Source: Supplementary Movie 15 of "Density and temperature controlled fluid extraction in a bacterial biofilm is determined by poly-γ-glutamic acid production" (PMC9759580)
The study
The authors place a 3 µl drop of B. subtilis on MSgg agar, which promotes biofilms, and film the young colony from below, through the agar, in brightfield during the first hours of growth at 38 °C. They compare the wild type, NCIB 3610, with mutants lacking single matrix components.

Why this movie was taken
According to the text, it belongs to the motion analysis of the epsA-O deletion strain, which cannot make the extracellular polysaccharide of the matrix. The strain is not printed in the frames. What is shown is the output of particle image velocimetry (PIV), which measures local displacement between successive images. Black arrows are velocity vectors. Colour is vorticity (local rotation), from -3 (dark blue) to 3 (yellow) per second; teal is near zero, and blue and yellow are opposite senses of rotation. The red hatched area on the right is the masked agar outside the colony. There is no clock or scale bar; the frame interval is not stated for this movie.

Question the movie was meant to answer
Is there motion inside a colony without this polysaccharide, and if so, where is it and how is it organised?

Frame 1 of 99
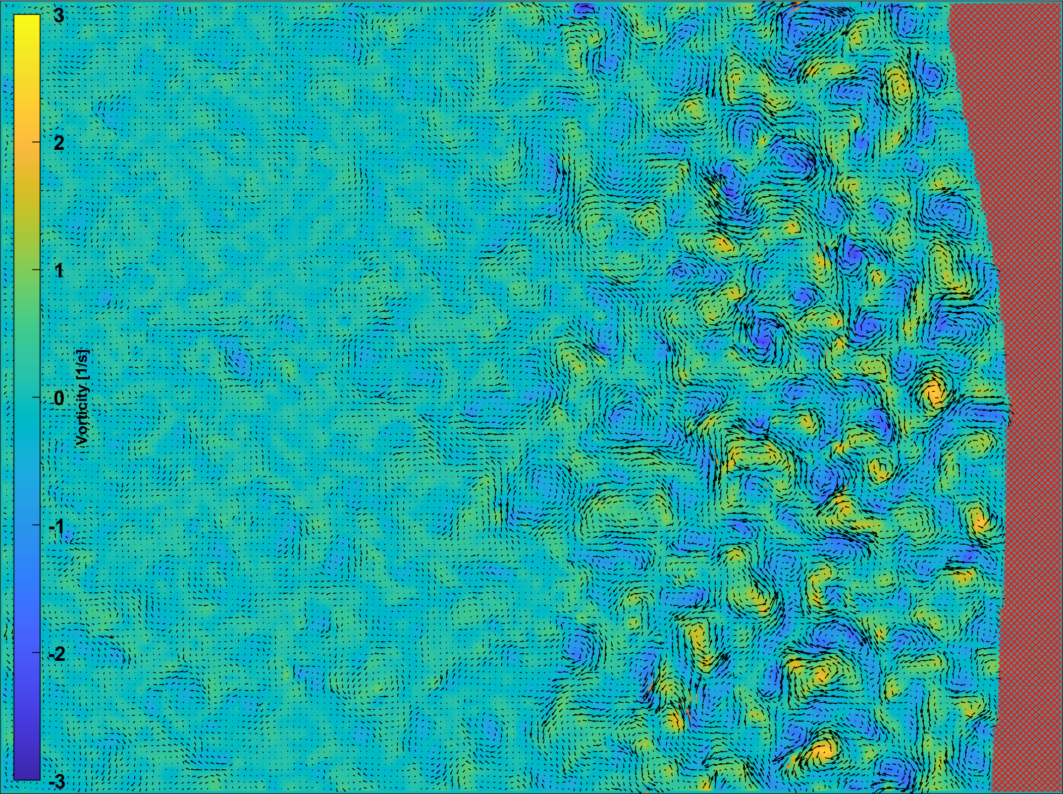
The colony is a dense population of rod-shaped B. subtilis on agar, and at this moment its outer zone is churning while its interior shows little shared motion. In other work, such colonies contain flagellated motile cells alongside matrix producers, which secrete exopolysaccharide, TasA fibres and the BslA surface coat, binding chained cells together. The epsA-O operon makes the polysaccharide and also encodes EpsE, a clutch that disengages the flagellar motor (PMC3000366), so a strain lacking it, as this one should be, loses both a glue and a potential brake on swimming. The movie asks whether its cells still move together, and where.

In a band roughly 0.3 mm broad behind the margin, cells move at about 5 µm per second, with local streams near 10, in small swirls of opposite rotation packed side by side and with no shared outward direction. Vorticity near 2 per second would mean a turn in roughly six seconds, far too fast for growth. Flagella are the likely motor, with crowded rods aligning and dragging neighbours and fluid, as in bacterial turbulence. Toward the centre, vectors shorten gradually to 1 or 2 µm per second. Those cells may be less motile, more crowded or short of oxygen; the companion brightfield view of this field has comparable texture there, so poor contrast is an unlikely cause.

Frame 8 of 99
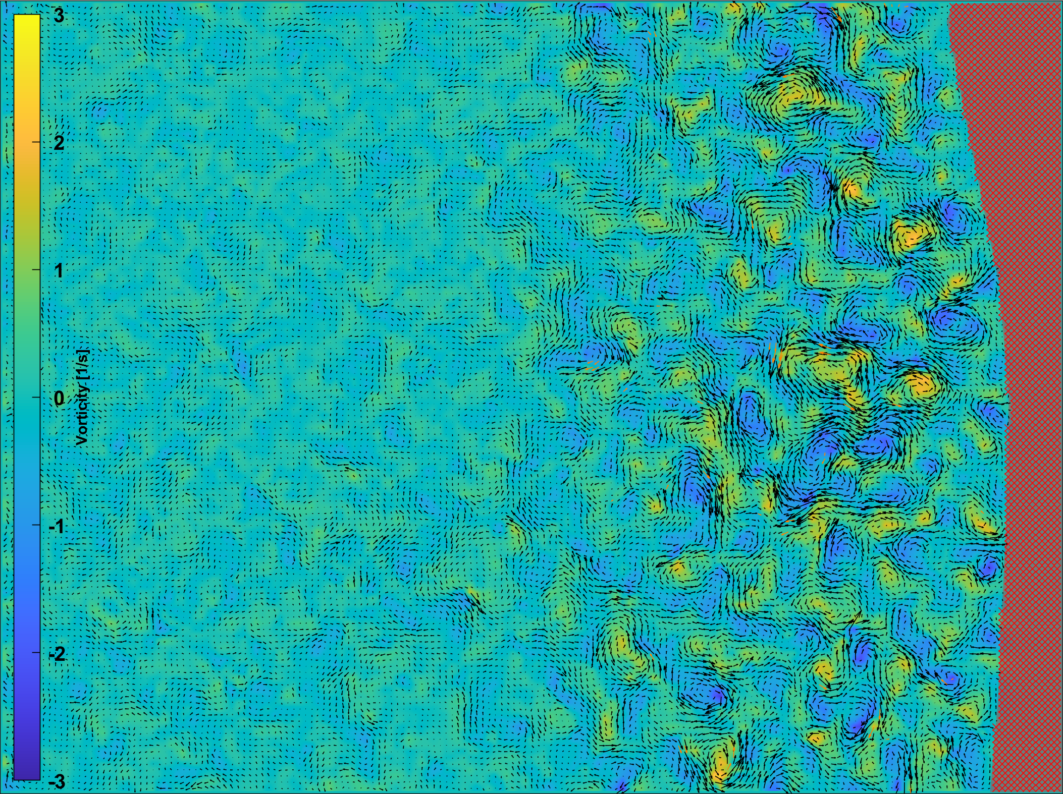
The cells in the outer zone keep swimming collectively while the pattern they make is continually rebuilt: most swirls present at the start have weakened, merged or been replaced, yet the active band keeps roughly the same width and place. The matching brightfield movie carries a clock of 0.1 s per image, so this turnover has taken only 0.7 s, much less than the several seconds a cell would need to go once around a swirl. The swirls are therefore momentary patterns of velocity, not loops that cells have completed. Individual swirls outlast single images. One strong vortex just behind the margin stays almost in place throughout, while counter-rotating swirls strengthen on its inner side and fast streams now run between them. This continuity argues that the vectors track real cell motion rather than PIV noise.

Such turnover fits dense swimmers that align locally and then destabilise one another's flow, as in other bacterial suspensions. A steady supply of flagellar thrust probably sustains it, since friction would quickly stop passive flow. If the strain is as described, coordinated motion here does not require the epsA-O polysaccharide. The interior gains no swirls, although its brightfield texture still shimmers, so cells there may jiggle in place. The unchanged margin says nothing about spreading, because the mask is fixed and the interval so short.

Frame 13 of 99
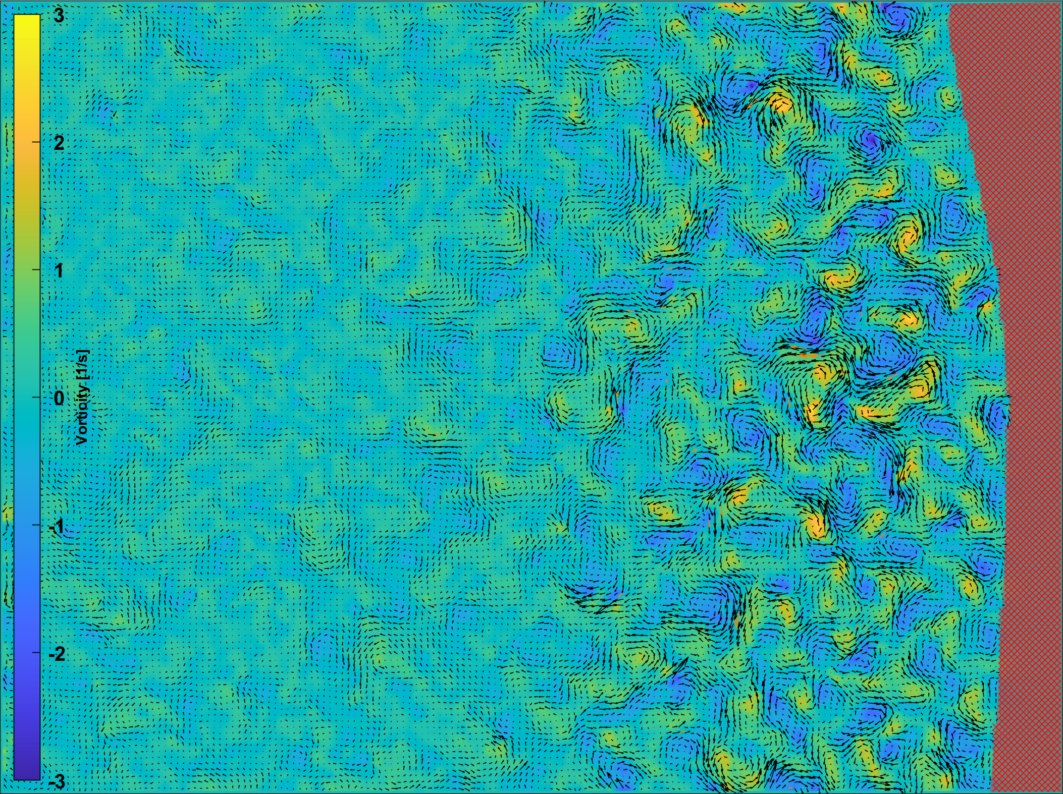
The outer-zone cells go on reorganising their swirls by deforming and replacing them, while swirl size and the width of the active band stay about the same. The vortex just behind the mid-margin is drawn out into an oblique, elongated shape, and the broad rotating arc on its inner side bends and breaks into smaller patches. Deeper in the band, a compact new vortex of the same sense appears and tightens over a few images, while another near the margin holds its place. Probably each group of aligned swimmers destabilises the flow of its neighbours until the pattern buckles. Opposite swirls sit roughly 30 µm apart, many cell lengths. That spacing could come from the cells' own interactions or from the thickness of the layer, which sets vortex size in other bacterial suspensions (PMC11481389); this movie cannot separate the two.

At the inner fringe, short streams and weak swirls flare up beside nearly still cells. Those cells can evidently be moved, either by their own flagella or by drag from neighbours, which favours a graded loss of activity over a rigid boundary. The deeper interior stays quiet.

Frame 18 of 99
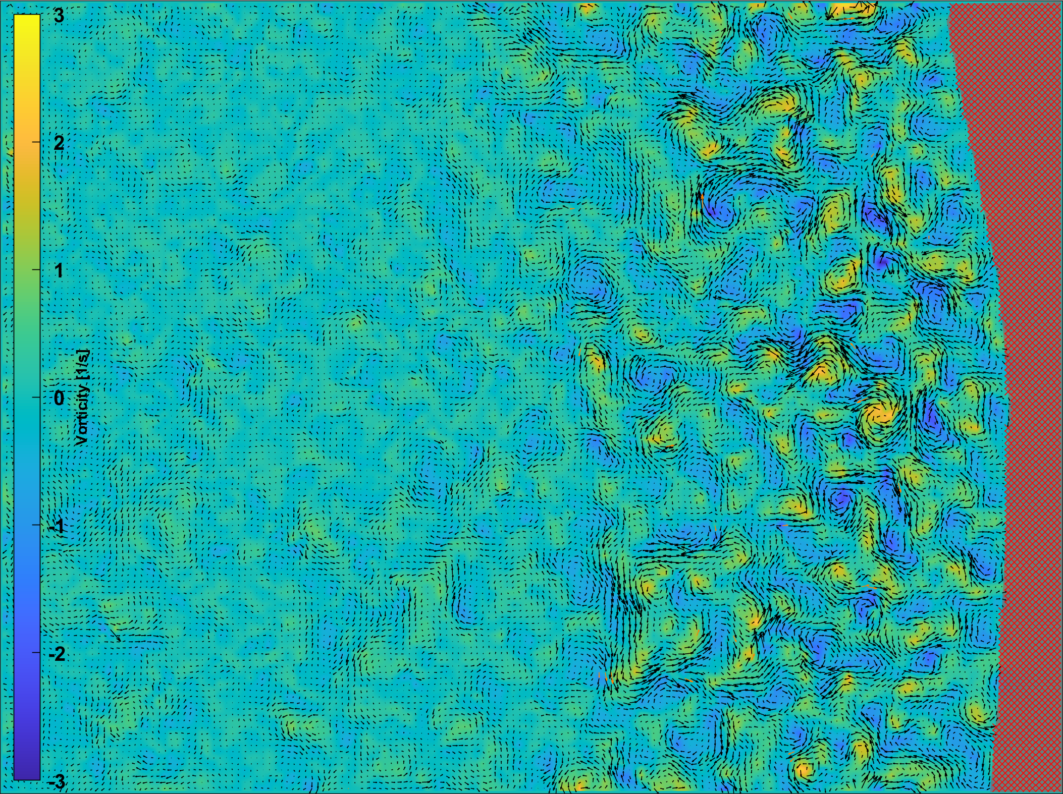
The swimmers near the mid-margin now gather scattered rotation into one strong vortex, so the flow builds swirls as well as breaking them. The elongated vortex and the same-sense patches around it draw together over about three images, or 0.3 s, into a compact, nearly round whirl. It peaks near the top of the scale, then broadens and weakens slightly, while a counter-rotating swirl persists on its margin side. In that time a fast cell travels only about 3 µm, so rods have not been collected from far away; more likely neighbours already in place are dragged into a common rotation, meshing with the opposed swirl like gears. The merged vortex stays about as large as others in the band, which fits a preferred size. Some vectors at the strongest shear look interpolated, so its peak speed is uncertain.

Deeper in the band, the compact vortex seen earlier stretches and fades while an opposite swirl beside it strengthens, then weakens. At the inner fringe, cells form longer streams and loose swirls, but the deeper interior stays nearly still, so this activity does not spread inward.

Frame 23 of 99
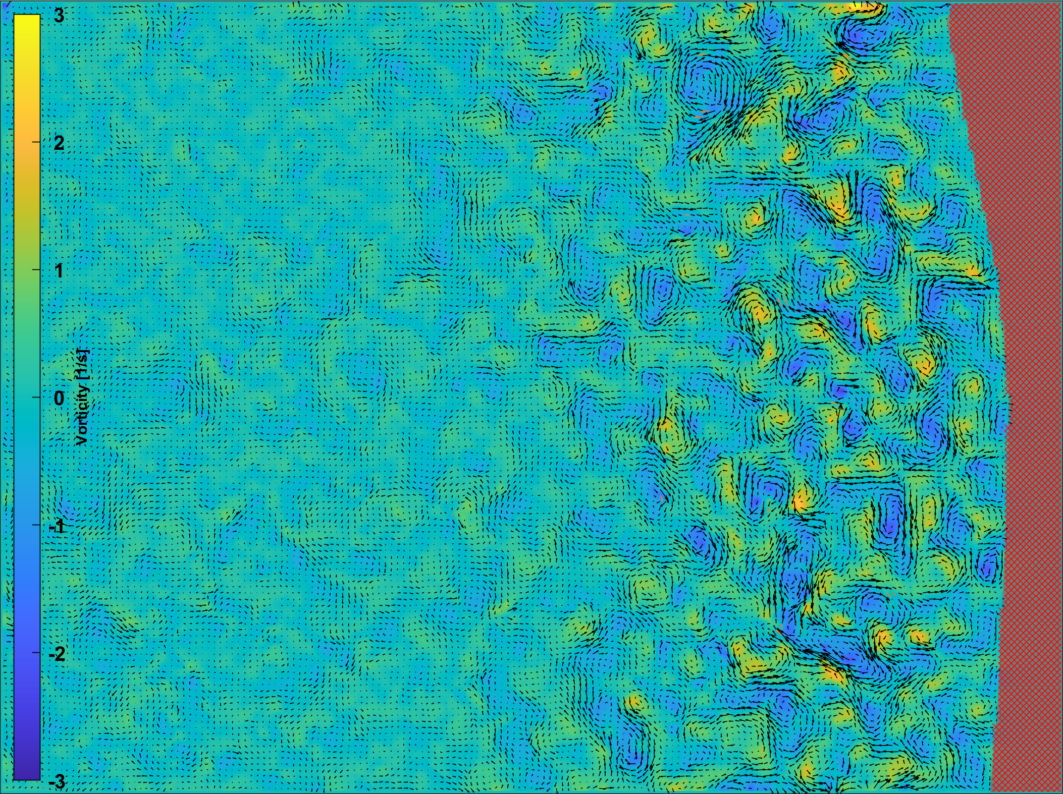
The outer-zone swimmers now dismantle the vortex they had just assembled. It stays strong for one image, then weakens and breaks into small patches over the next three or so, about as fast as it formed. Its counter-rotating neighbour on the margin side outlives it, so meshed swirls need not rise and fall together. At 0.1 s per image the whole structure lived for about half a second, too briefly for any cell to circle it even once. Probably a modest change in heading among many crowded rods is enough to redirect their summed thrust into new swirls, such as the elongated counter-rotating one growing nearby.

Near the upper inner part of the band, cells form a broad, slowly turning vortex flanked by a fast oblique stream. It is clearly wider than most, so the common swirl size is a preferred scale, not a strict ceiling. In the lower inner fringe, a long bent stream persists and then fades, leaving cells there much quieter. The fringe's activity is therefore intermittent, with those cells able to move but not continuously driven, while the deeper interior remains nearly still.

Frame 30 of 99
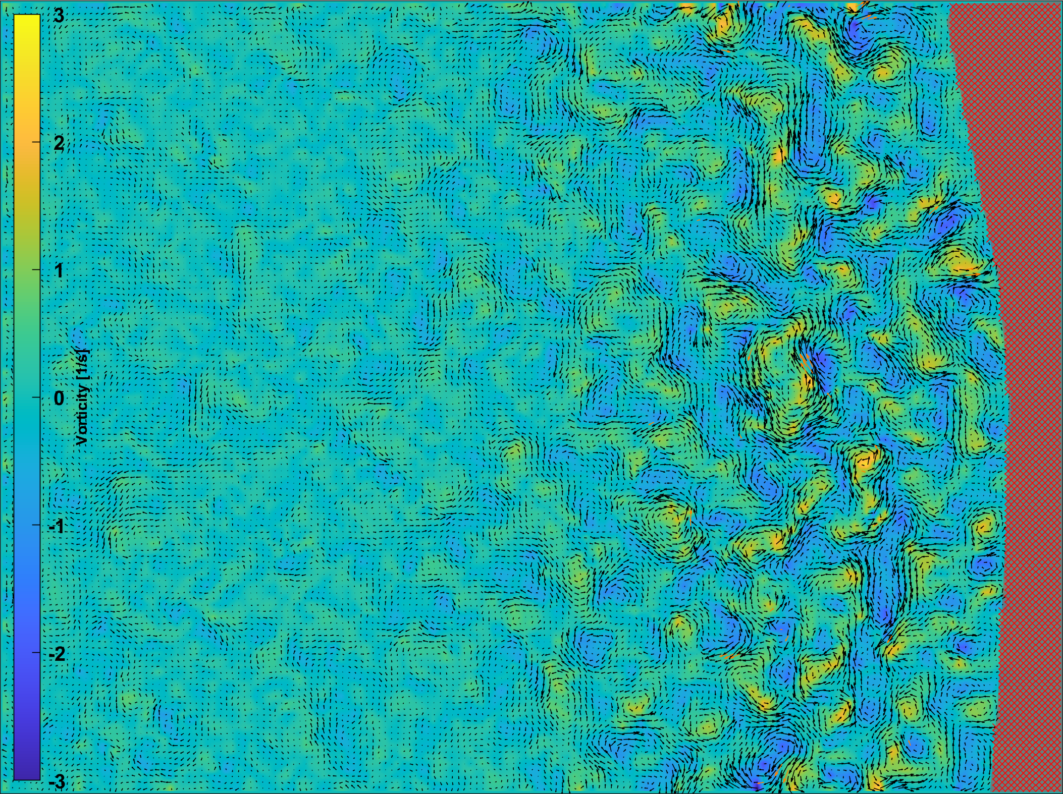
The outer-zone swimmers now organise their flow into two unlike forms, a ring and long opposed lanes. Near the middle of the band, cells gather scattered streams over about three images into a large loop whose rotation is concentrated in arcs along its rim, around a weaker core. Neighbouring groups are momentarily heading along a curved stream instead of spinning like a solid disc, but in 0.3 s each cell covers only a short piece of the rim. Some vectors on the sharpest side look interpolated, so the local peak is uncertain.

Nearer the margin, the elongated vortex persists throughout, shifting slightly and lengthening between opposed streams, while a similar one deeper in the band fades. Rods aligned along such streams may steady the flow, but the fading twin shows that elongation alone does not ensure persistence.

The broad vortex near the upper inner band breaks up within about two images, so large size does not guarantee a long life. A swirl strengthens in the lower inner fringe, again beside quieter cells, but the deeper interior stays nearly still.

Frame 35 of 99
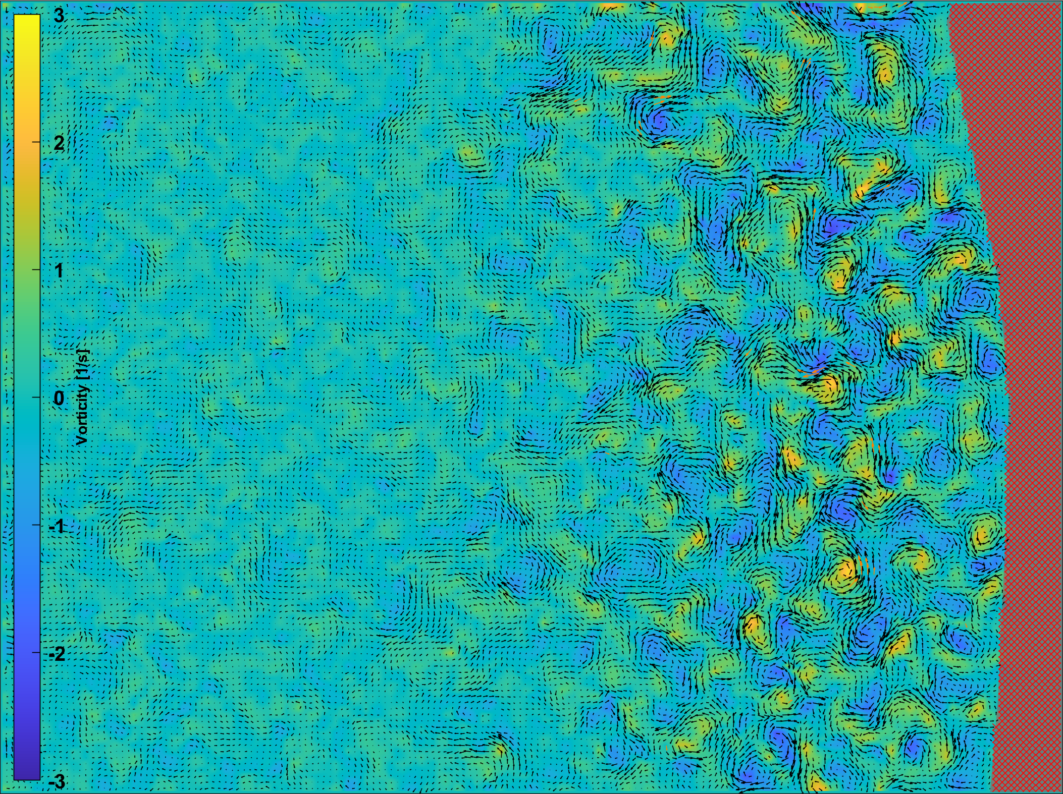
The outer-zone swimmers lose both large structures within about five images, half a second, turning the ring and the long lanes into compact swirls. The ring's rotation first gathers on its inward side, while a counter-rotating vortex beside it tightens. The ring then opens and trails a stretched stream, and the paired vortex weakens as a small, round whirl of the ring's sense appears beside it. Cells move only about 5 µm in this time, so they do not circulate and then leave; probably the crowded rods along the rim fall out of step where neighbouring streams oppose them, and the remaining alignment supports only smaller turns.

The lane vortex slides along its own axis, shortens and rounds up, as an opposite-sense whirl strengthens beside its former position and persists. Alignment along lanes therefore gave only brief stability, weakening my idea that it steadies the flow.

By contrast, one vortex right at the margin keeps its place throughout. The edge may shield cells from shear on one side, but that is a guess. Cells in the inner fringe form new short streams as the earlier swirl there fades, and the deeper interior stays nearly still.

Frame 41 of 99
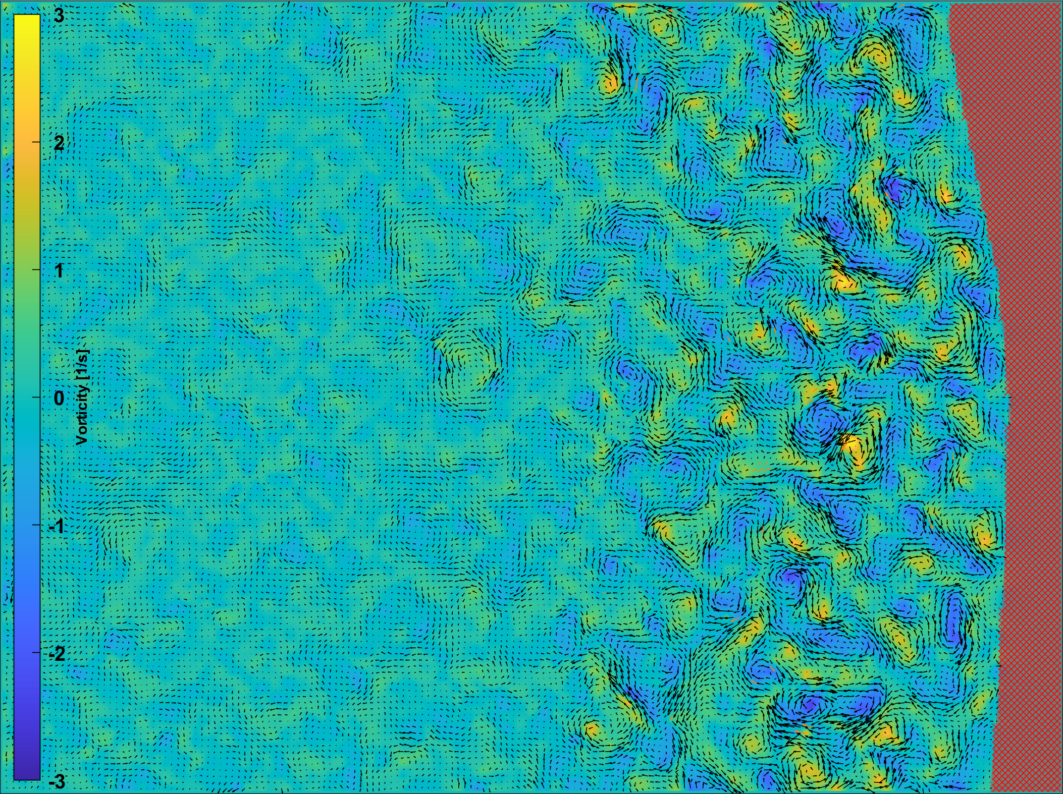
The outer-zone swimmers now sustain a counter-rotating pair near the middle of the band. One vortex holds its place through the whole interval, contracting from a stretched patch to a compact whirl. Its opposite-sense neighbour becomes stronger and broader over the last few images, and fast arrows run between them. Probably rods aligned in that shared stream push both loops, so each helps drive the other, although the sharpest shear may exaggerate the peak. The round whirl that came from the ring, by contrast, breaks up within about three images.

Near the margin, the persistent vortex stays put, and a new opposite-sense one beside it, elongated along the edge, lasts about four images. This fits my guess that the edge shelters cells from shear, but lone examples cannot prove it.

Well inside the band, normally quiet cells build a weak, isolated ring over the last three images. No stream visibly links it to the band, so local flagellar activity is plausible. The interior is therefore mostly quiet, not uniformly immobile.

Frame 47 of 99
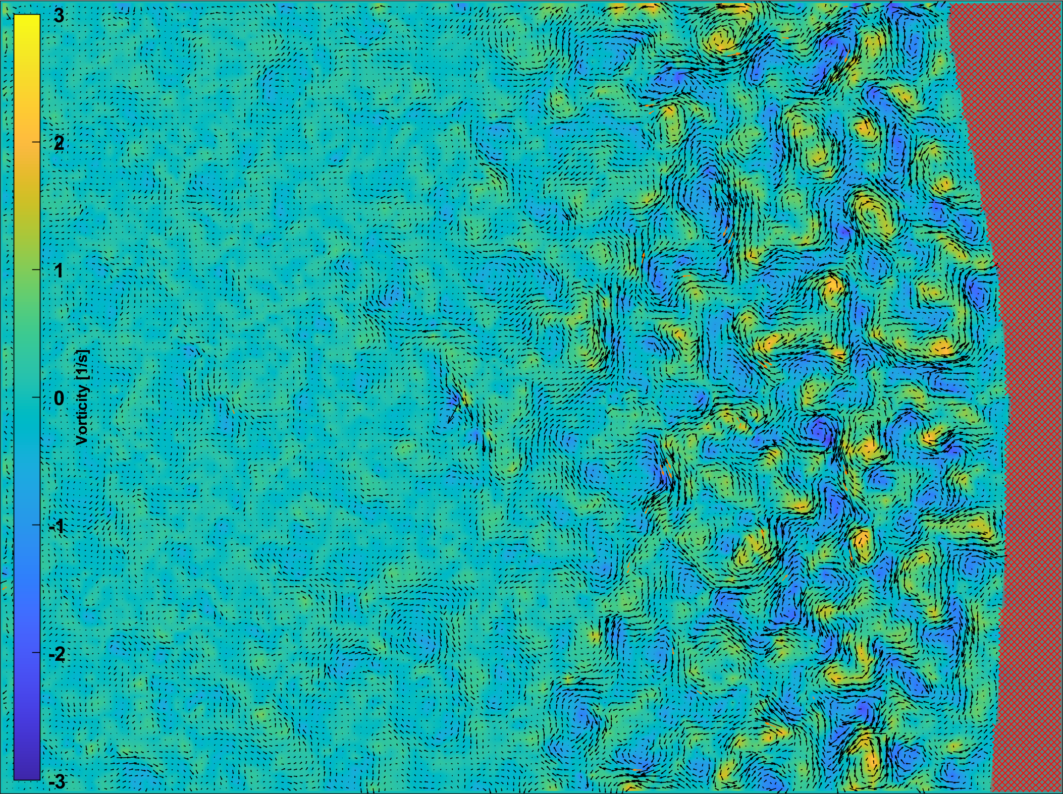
The outer-zone swimmers show that paired vortices need not support each other equally. One member of the mid-band pair keeps its place throughout, tightening to its strongest around the fourth and fifth images, while its opposite-sense partner stretches, splits and shrinks to a small spot. This weakens my idea that each loop drives the other; the survivor probably draws on several surrounding streams, although interpolated vectors make its peak uncertain.

Lower in the band, cells circulating around two cores join into one long racetrack, with a counter-rotating lane beside it. It lasts about four images, then shortens, and a second drawn-out vortex nearby dissolves, so elongation again proves temporary. At the margin, the long-lived vortex persists but is now stretched inward, so the edge does not prevent deformation.

The isolated interior ring does not simply vanish. It opens on one side over about three images, and its inward flank becomes a narrow stream that lengthens away from the ring. The abrupt, oversized vectors in the last two images, locally above 15 µm per second, mostly lie along this stream and near its direction, so real fast motion is likely, whether of a few swimmers or a passing object, even if single arrows are unreliable. Cells in the mid-height inner fringe form new streams, but most of the interior stays quiet.

